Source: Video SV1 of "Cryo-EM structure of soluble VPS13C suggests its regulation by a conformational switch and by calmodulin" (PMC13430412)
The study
The authors examine the structure and regulation of human VPS13C, a large bridge-like protein thought to carry lipids between organelle membranes and linked to Parkinson's disease. Earlier work placed it in the cytosol and at contacts between the endoplasmic reticulum and late endosomes/lysosomes. They also ask whether calcium signals play a part in its behaviour.

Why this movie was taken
It is a live-cell test using thapsigargin, a drug chosen with the aim of raising cytosolic calcium. Human RPE-1 cells express full-length VPS13C tagged with mStayGold (left panel, green: where VPS13C is) and the calcium sensor R-GECO (right panel, magenta: brighter when calcium rises). Both panels show the same field. Spinning-disk confocal imaging at 37 °C, one frame every 5 s, 72 frames; the printed clock (h:min:s) runs from 00:00:00 to 00:05:55. Thapsigargin (1 µM final) is added at 35 s (frame 8). Scale bars 10 µm.

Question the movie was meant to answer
What do the calcium signal and the distribution of VPS13C each do before and after thapsigargin is added?

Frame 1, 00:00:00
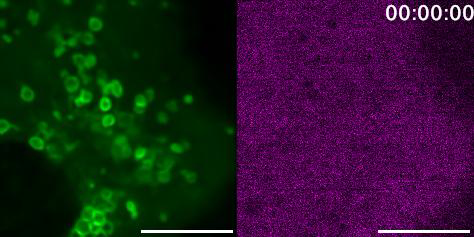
In this resting RPE-1 cell, VPS13C is already concentrated on organelles before any drug arrives. Tagged VPS13C outlines dozens of round vesicles, many about 1–1.5 µm across with dark lumens, so it sits at their surface rather than inside; a weak haze between them is probably the cytosolic pool. Their size and earlier work make late endosomes/lysosomes the likely identity, though no organelle marker is shown. Many crowd beside a large area that lacks VPS13C but still contains R-GECO. This is probably the nucleus, which a small sensor can enter and so large a protein cannot.

From other work, VPS13C is a rod with a lipid-lined groove. It binds VAP proteins on the ER and Rab7 on late endosomes/lysosomes, so lipids could flow between the two membranes. The rims alone cannot tell us whether the ER is engaged at each vesicle or whether lipid is moving.

R-GECO is dim, noisy and nearly uniform, with no local flashes, consistent with low resting calcium. Normally SERCA pumps keep it low by returning leaked calcium to the ER. Thapsigargin blocks SERCA, so the leak should go unopposed and store-operated entry may follow. The test is whether VPS13C's partition between rims and cytosol then changes.

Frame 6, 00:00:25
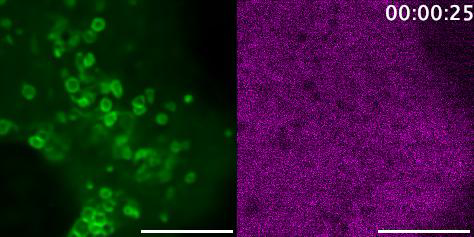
Before any drug, VPS13C holds a steady resting distribution. Nearly every vesicle that can be followed keeps its VPS13C rim for the full 25 s, and the cytosolic haze neither brightens nor fades clearly. A stable rim could mean long-lived binding or balanced exchange with the cytosol; only a bleaching test could separate these.

The vesicles mostly jostle within about one diameter, and the cluster beside the probable nucleus stays packed. This suggests confinement by crowding, cytoskeleton or contacts, probably with brief motor pulls. Some rims sharpen or blur as vesicles move through focus, so this is not evidence of VPS13C recruitment or loss.

R-GECO brightens by roughly a third above background over these 25 s, with the largest step at 20 s. Cytoplasm, cell edge and probable nucleus rise together, without a flash or travelling wave. Thapsigargin is still 10 s away, so it cannot be the cause. A small spontaneous calcium rise is possible. Blue light probably used to image mStayGold can also photoactivate R-GECO, but that effect decays within about a second (PMC3586699), so it should not build up over frames 5 s apart. Only a clearly larger rise should count as the drug's effect.

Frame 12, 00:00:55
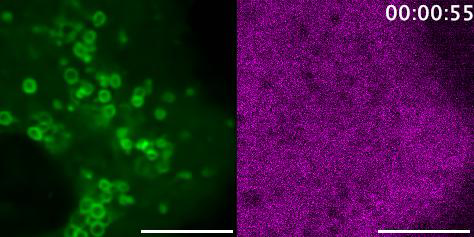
In the first 20 s after thapsigargin, cytosolic calcium begins to climb, while VPS13C stays where it was. R-GECO falls back from 25 s to about 40 s, then brightens in each of the next three frames by growing steps, across cytoplasm, cell edge and probable nucleus alike. By 0:55 it stands about a fifth above its highest pre-drug level. A waveless, accelerating climb is what SERCA block should produce: the drug does not open a release channel, it leaves the ER's passive leak uncorrected. The pre-drug fluctuation was nearly as large, so one more frame is needed before drift can be dismissed.

That earlier brightening reversed under continued imaging, which makes cumulative photoactivation a less likely cause of it.

VPS13C still rims the same vesicles, and the cytosolic haze is nearly unchanged. Several clustered rims sharpen abruptly at 40 s, just after drug addition. In the same step the whole field jumps by nearly 1 µm, as if adding the drug nudged the dish and changed the focal plane, so this is not recruitment. VPS13C binding has therefore not visibly responded to the calcium rise so far.

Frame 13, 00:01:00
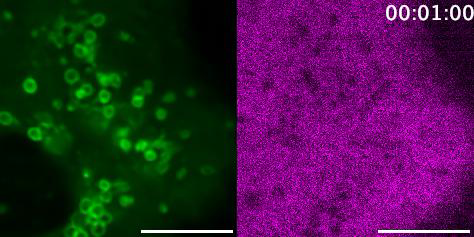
Cytosolic calcium is now rising more convincingly, 25 s after thapsigargin. R-GECO brightens across the whole cell in one 5 s step, including over the probable nucleus, and remains strongest toward the cell edge. This makes baseline drift a weaker explanation for the earlier creep. With SERCA blocked, calcium leaking from the ER probably now outpaces removal by plasma membrane pumps and mitochondria. The edge bias could hint at store-operated entry, but it was there before the drug, so it may only reflect cell shape or sensor distribution.

The brighter cytosol also makes small dark holes in R-GECO easier to see. Several coincide with VPS13C-ringed vesicles, as expected if the sensor is excluded from their lumens; those within the nuclear area are probably nucleoli.

VPS13C still rims the same vesicles, with no clear change in the cytosolic haze. Some clustered rims blur or regroup, as they did before the drug. Any VPS13C response therefore either lags this early rise or needs more calcium.

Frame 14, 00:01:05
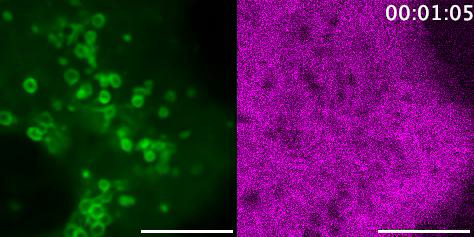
Cytosolic calcium climbs again, 30 s after thapsigargin, so the rise is now sustained rather than a single-frame fluctuation. R-GECO brightens across the cell and over the probable nucleus within the same 5 s step, with no visible wavefront or local hot spot. Calcium probably leaks from ER throughout the cytoplasm and reaches the nucleoplasm by diffusing through nuclear pores, faster than this frame rate can resolve. Another consecutive increase makes baseline drift unlikely and fits SERCA block, although the movie cannot separate store leak from any calcium entering across the plasma membrane.

VPS13C has not followed. The same vesicles keep their rims, the haze between them shows no clear change, and the nuclear area stays empty of it. A few vesicles shift or change focus. A faint strand of VPS13C signal lies beside one central vesicle, as it already did at 0:40–1:00, before calcium had risen far. It is perhaps a tubule or ER strand and need not be a calcium response. If calcium does control VPS13C binding, this level or duration is not yet enough to alter it visibly.

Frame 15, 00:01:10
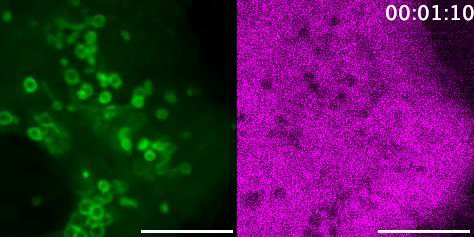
Cytosolic calcium is still climbing 35 s after thapsigargin, and R-GECO brightens for another consecutive 5 s step. The rise again spans the cytoplasm and probable nucleus together, without a wavefront. The edge remains brighter than the interior by about the same ratio as before the drug, which suggests cell shape or sensor distribution rather than calcium entering at the periphery. ER leak, perhaps now joined by store-operated entry, is probably still outpacing removal by plasma membrane pumps and mitochondria. Against the brighter cytosol, many round R-GECO holes now line up with individual VPS13C rings, strengthening the view that VPS13C coats vesicles whose lumens exclude the sensor.

VPS13C itself remains on those rims, with no clear gain or loss. The faint strand near the central vesicles persists, making a motion streak less likely; similar wisps among other clusters could be tubules, elongated vesicles or ER-associated protein. Averaged across the cell, the haze stays within a few percent of its pre-drug level. Rising calcium has therefore neither stripped VPS13C from its vesicles nor clearly recruited more.

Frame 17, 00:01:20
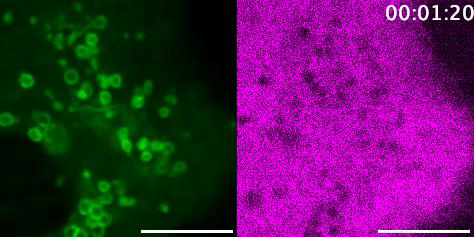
Cytosolic calcium keeps rising 45 s after thapsigargin, but the climb is now slowing. R-GECO brightens over both 5 s steps, the second less than half the first, across the cytoplasm and probable nucleus, again without a wavefront. This fits ER leak that blocked SERCA can no longer recapture, with removal beginning to catch up as the store empties. STIM1 would then be expected to open Orai channels, so entry may contribute, but the movie cannot separate the two sources. The display clips only scattered points near the edge, and the dimmer interior slows too, so the slowing is probably real.

VPS13C still marks the same vesicles, with no clear change in the haze. One large patch beside the probable nucleus turns from folded wisps into a smooth disc about 2–2.5 µm across. A similar disc was visible there at 0:40–0:45, and R-GECO is reduced over it, so this is probably an existing large vesicle or cluster seen nearer its surface, not new recruitment. The thin central strand persists across all three frames, favouring a real membrane element such as a tubule or ER strand, though its identity needs a marker.

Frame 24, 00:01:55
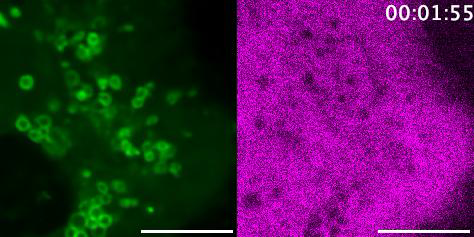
Cytosolic calcium appears to have peaked at about 1:30, 55 s after thapsigargin, and is now easing down. R-GECO levels off from 1:20 to 1:30, then fades gradually to 1:55 in the cytoplasm and over the probable nucleus, with about four-fifths of its rise still present. As the ER store runs down, its leak should weaken, so plasma membrane pumps and mitochondria probably now remove calcium slightly faster than leak and any store-operated entry supply it. Some bleaching or focus drift could add to the fade.

VPS13C has come through this apparent peak without visibly leaving its vesicles: most rims persist, and the haze shows no lasting change. Individual rims flicker in sharpness and the central strand is fading by 1:55, most likely through focus or movement. One ringed vesicle moves nearly 2 µm to join the group beside the large patch, mostly within about 10 s, and keeps its coat, suggesting motor transport. A delayed response to sustained calcium remains possible.

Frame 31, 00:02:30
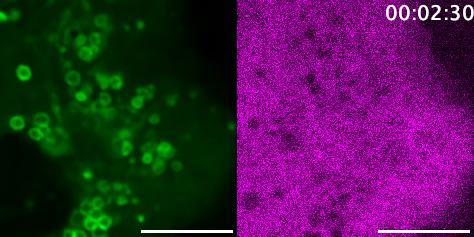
Cytosolic calcium keeps falling slowly from its peak but remains well above rest almost 2 min after thapsigargin. R-GECO dims across the cytoplasm and probable nucleus, pausing from about 2:15 to 2:25, and stays brightest toward the cell edge. With SERCA still blocked, calcium cannot return to the ER in bulk, so plasma membrane pumps and mitochondria are probably clearing it as store leak wanes. Residual store-operated entry could slow the fall, and bleaching could exaggerate it.

VPS13C stays on its vesicles through this decline: isolated rings remain crisp, even as they drift, and cluster members mostly rearrange. Faint elongated VPS13C structures are somewhat more noticeable. One near the large patch appears by about 2:10 and persists as a thinner, longer strand at 2:30, too lasting for a motion streak. It could be a tubule from an endolysosome or VPS13C along ER, and focus may have revealed it. Similar strands came and went earlier, so this is only a hint of redistribution, without clear loss from the rims.

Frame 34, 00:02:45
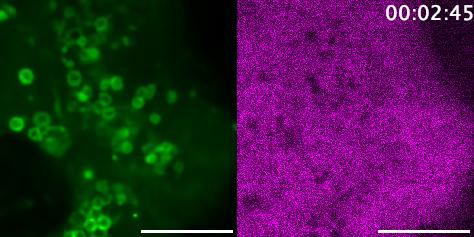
Cytosolic calcium continues its slow decline, about 2 min after thapsigargin, without returning to rest. R-GECO dims modestly over these 15 s in the cytoplasm and probable nucleus together, with no local event. A smooth, cell-wide fall fits continuing removal by plasma membrane pumps against a weakening store leak, though bleaching cannot be excluded.

VPS13C still holds its vesicles. Isolated rings and the pair beside the large patch keep their coats, while members of the upper and peripheral clusters regroup or shift focus. The thin strand above the large patch persists in every frame, so it is a real structure, tubule or ER, but it has not lengthened or multiplied. This weakens the earlier hint of redistribution.

One upper compartment excludes both R-GECO and the VPS13C haze yet carries only a faint rim. Organelles therefore probably differ in how much VPS13C they bind; it may not be an endolysosome at all.

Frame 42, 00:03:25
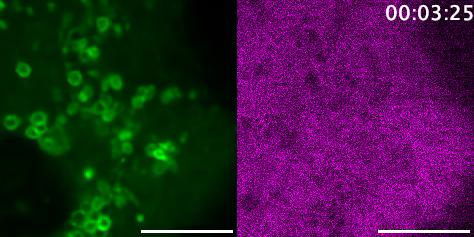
Cytosolic calcium keeps draining from its peak. R-GECO dims gradually across the cytoplasm and probable nucleus, and at nearly 3 min after thapsigargin the cell edge is still the brightest region. There is no second rise, so any store-operated entry is probably too weak to outpace removal, though bleaching may add to the fade.

VPS13C still coats its vesicles. Several isolated rings look a little dimmer, but the cytosolic haze does not clearly gain signal, so bleaching or focus is as likely as release. A lone peripheral vesicle is lost between 2:50 and 3:00 as a neighbour less than 2 µm away becomes a pair. It probably moved there and docked, coat intact, although leaving focus is possible. The peripheral cluster tightens into flattened, brighter profiles, which overlap between packed coats could explain without new recruitment.

The strand above the large patch fades, while a thin one emerges beside the lower cluster. This turnover suggests transient tubules or ER segments crossing focus rather than lasting redistribution.

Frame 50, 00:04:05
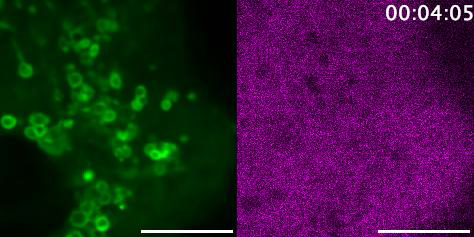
Cytosolic calcium keeps falling, now 3.5 min after thapsigargin, with about a fifth of the rise left. R-GECO dims in the same proportion at the cell edge, in the interior and over the probable nucleus, with no second rise. That constant ratio argues that the edge bias reflects cell shape or sensor distribution rather than local entry. Removal probably still outpaces store leak and any entry, with bleaching a possible contributor.

VPS13C remains on its vesicles, with no clear gain in the haze. In the peripheral cluster, bright coats now meet in a curved band in which a small ring can still be made out. A compact VPS13C-positive body at the edge of the large patch also brightens from about 3:35. Overlap or movement into focus could explain both; local enrichment is possible.

The most notable change is at one isolated vesicle: a thin VPS13C-positive strand, about 3 µm long, appears attached to its rim between 4:00 and 4:05. A motor pulling a tubule from an endolysosome could do this in 5 s, but so could a passing membrane strand or ER contact entering focus. A similar strand stood on a small body nearby at 3:50–4:00. In the same step, a small bright VPS13C spot apparently shifts nearly 2 µm toward the lower cluster, a speed compatible with motor transport.

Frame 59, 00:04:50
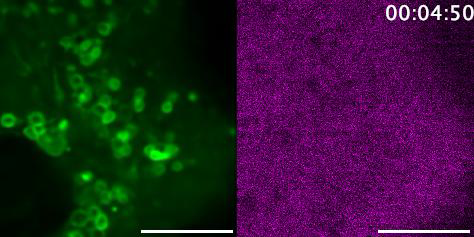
Cytosolic calcium keeps declining, now more than 4 min after thapsigargin, and R-GECO is close to its pre-drug reading. It dims modestly across the cytoplasm and probable nucleus with no rebound, as expected if removal still outpaces leak and any entry, with some bleaching possible.

VPS13C still coats most vesicles, and the haze gains no clear signal. The strand on the isolated vesicle reaches nearly 5 µm at 4:10–4:15, toward another VPS13C-positive body, and stays attached through 4:50. That argues against a chance crossing and favours a tubule drawn from that organelle, though an attached ER strand remains possible. From 4:10 the vesicle's rim fades, to about a fifth of its signal by 4:30, yet it remains a hollow ring. Neighbours keep their rims, so this organelle may be leaving focus, although local VPS13C release, or spread into the strand, cannot be excluded. The strand on the small body nearby, about 3 µm long, stands out again at 4:50.

In the peripheral cluster, a bright, flattened crescent persists, and the cluster's total VPS13C signal reaches about half as much again as at 3:00. Overlap of coats within the plane would not add signal, so vesicles are probably entering focus or VPS13C is becoming locally enriched.

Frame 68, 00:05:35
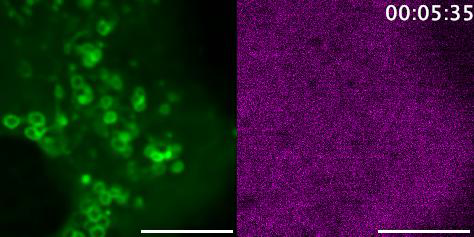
Cytosolic calcium is close to its pre-drug reading 5 min after thapsigargin. R-GECO dims only slightly across the cytoplasm and probable nucleus with no rebound, so any store-operated entry is probably still outpaced by removal, though bleaching could account for part of so small a change.

VPS13C remains on its vesicles without a clear gain in the haze. The isolated vesicle that dimmed earlier is still there as a faint hollow ring, with its strand most visible at 5:00–5:20, and its coat does not recover. Its persistence shows that the organelle was not lost, but leaves both a focus change and partial VPS13C release open. By 5:25–5:30 it flattens into an elongated profile. The longer strand nearby thins into a short profile by 5:35, through retraction or loss of focus.

The large patch beside the probable nucleus draws into a point from about 5:10, then fades as neighbouring rings stay crisp. It may be deforming under a motor's pull or leaving focus. In the peripheral cluster, the bright crescent compacts, spreads again, then splits into bright spots between rings. Its total signal slips back and levels off, which argues against steady VPS13C accumulation.

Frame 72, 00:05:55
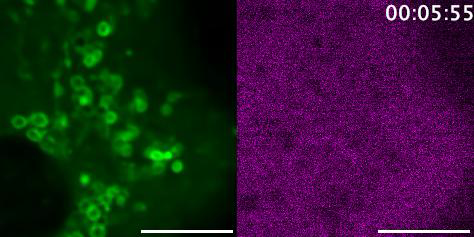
Cytosolic calcium has nearly levelled off as the movie ends, 5 min 20 s after thapsigargin. R-GECO changes very little across the cytoplasm and probable nucleus and now matches its reading just before the drug, with no rebound. Removal has therefore probably caught up with store leak and any entry, although bleaching could hide a small remaining elevation.

VPS13C stays on its vesicles, and the haze gains no clear signal. Beside the probable nucleus, one ringed vesicle moves nearly 1 µm, mostly after 5:45, until it almost touches its neighbour; both keep separate coats, so this is approach, not fusion. A strand joining an elongated body to a bright spot is clearest at 5:45, then fades, matching the earlier turnover of tubules or ER segments. The peripheral cluster's bright spots merge again, consistent with shifting overlap.

Overall, a slow calcium rise and near-complete decline neither stripped VPS13C from vesicles nor recruited it broadly: total rim signal wandered by about a tenth without following calcium. Individual vesicles and clusters did dim or brighten. Small exchanges, or changes in its conformation or lipid transfer, would be invisible here, and different calcium signals could act differently.

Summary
VPS13C is thought to carry lipids between the ER and late endosomes/lysosomes. In this cell it rims round vesicles, probably those organelles, with a weak, probably cytosolic haze between them. SERCA pumps normally return leaked calcium to the ER. Thapsigargin (0:35) blocks them, so the leak goes uncorrected.

R-GECO is dim at rest, with a reversible fluctuation of about a third before the drug. It climbs from 0:45, passes its pre-drug range at 0:50, rises across cytoplasm and probable nucleus together without a wave, and peaks at about 1:30. About four-fifths of the rise remains at 1:55 and a fifth at 4:05; by 5:35–5:55 it matches the reading just before the drug. Plasma membrane pumps and mitochondria probably clear calcium as the store runs down, though bleaching may exaggerate the fall. No second rise reveals store-operated entry.

VPS13C stays on vesicle rims throughout. Vesicles jostle, regroup and sometimes travel with their coats, thin strands come and go, and some vesicles and clusters dim or brighten, but total rim signal wanders only by about a tenth and the average haze by a few percent, neither following calcium.

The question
Calcium is low before thapsigargin (0:00–0:35), rises after it (0:45–1:30), then returns to its pre-drug reading (1:35–5:55). VPS13C rims vesicles before the drug, through the rise and peak, and afterwards, without broad release or recruitment. In the study's companion video of an N-terminal VPS13C fragment, calcium also rises after thapsigargin and the fragment stays in place.

The movie answers the descriptive question clearly at this scale, but only partly settles whether calcium regulates VPS13C. It shows one field, without a vehicle control, organelle marker or calibrated calcium level. The field jumps by nearly 1 µm at 0:40, and focus changes could hide small shifts. Time also matters: in the companion LLOMe video, rim signal more than doubles, but barely changes in the first 6 min, longer than this movie follows the drug. In other work, BAPTA did not block LLOMe-induced VPS13C recruitment (PMC12081312), which agrees with calcium not being the trigger. Binding turnover, conformation and lipid transfer are invisible here, and a faster, larger or local calcium signal could act differently.

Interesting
1. A VPS13C-positive strand appears on an isolated vesicle at 4:00–4:05, reaches nearly 5 µm, and is still seen at 5:20, while the vesicle's coat falls to about a fifth from 4:10 to 4:30. It could be an endolysosomal tubule or an ER contact; the dimming could be focus or VPS13C loss. I am fairly confident the strand is real, but not of its identity; similar strands predate the peak, so a calcium link is doubtful. Test: image with LAMP1 and ER markers in z-stacks, with and without nocodazole.

2. VPS13C in the peripheral cluster forms bright crescents and spots between packed vesicles (about 4:05–5:55), and the cluster's total signal rises by about half from 3:00 to 4:50. In-plane overlap alone would not add signal, so vesicles entering focus or local enrichment at contacts are needed. Similar crescents become widespread in the LLOMe video after about 10 min. Here they are confined to one group and arrive as calcium falls, so confidence in a drug effect is low. Test: compare VPS13C with a uniform membrane marker in z-stacks, with a vehicle control.

3. Coat brightness differs between vesicles, and one upper compartment that excludes R-GECO and haze has only a faint rim (clearest at 2:45). VPS13C binding may depend on organelle identity or Rab7 state. I am moderately sure of the variation, less of its cause, because focus contributes. Test: measure VPS13C per vesicle against Rab7, LAMP1 and pH in z-stacks.

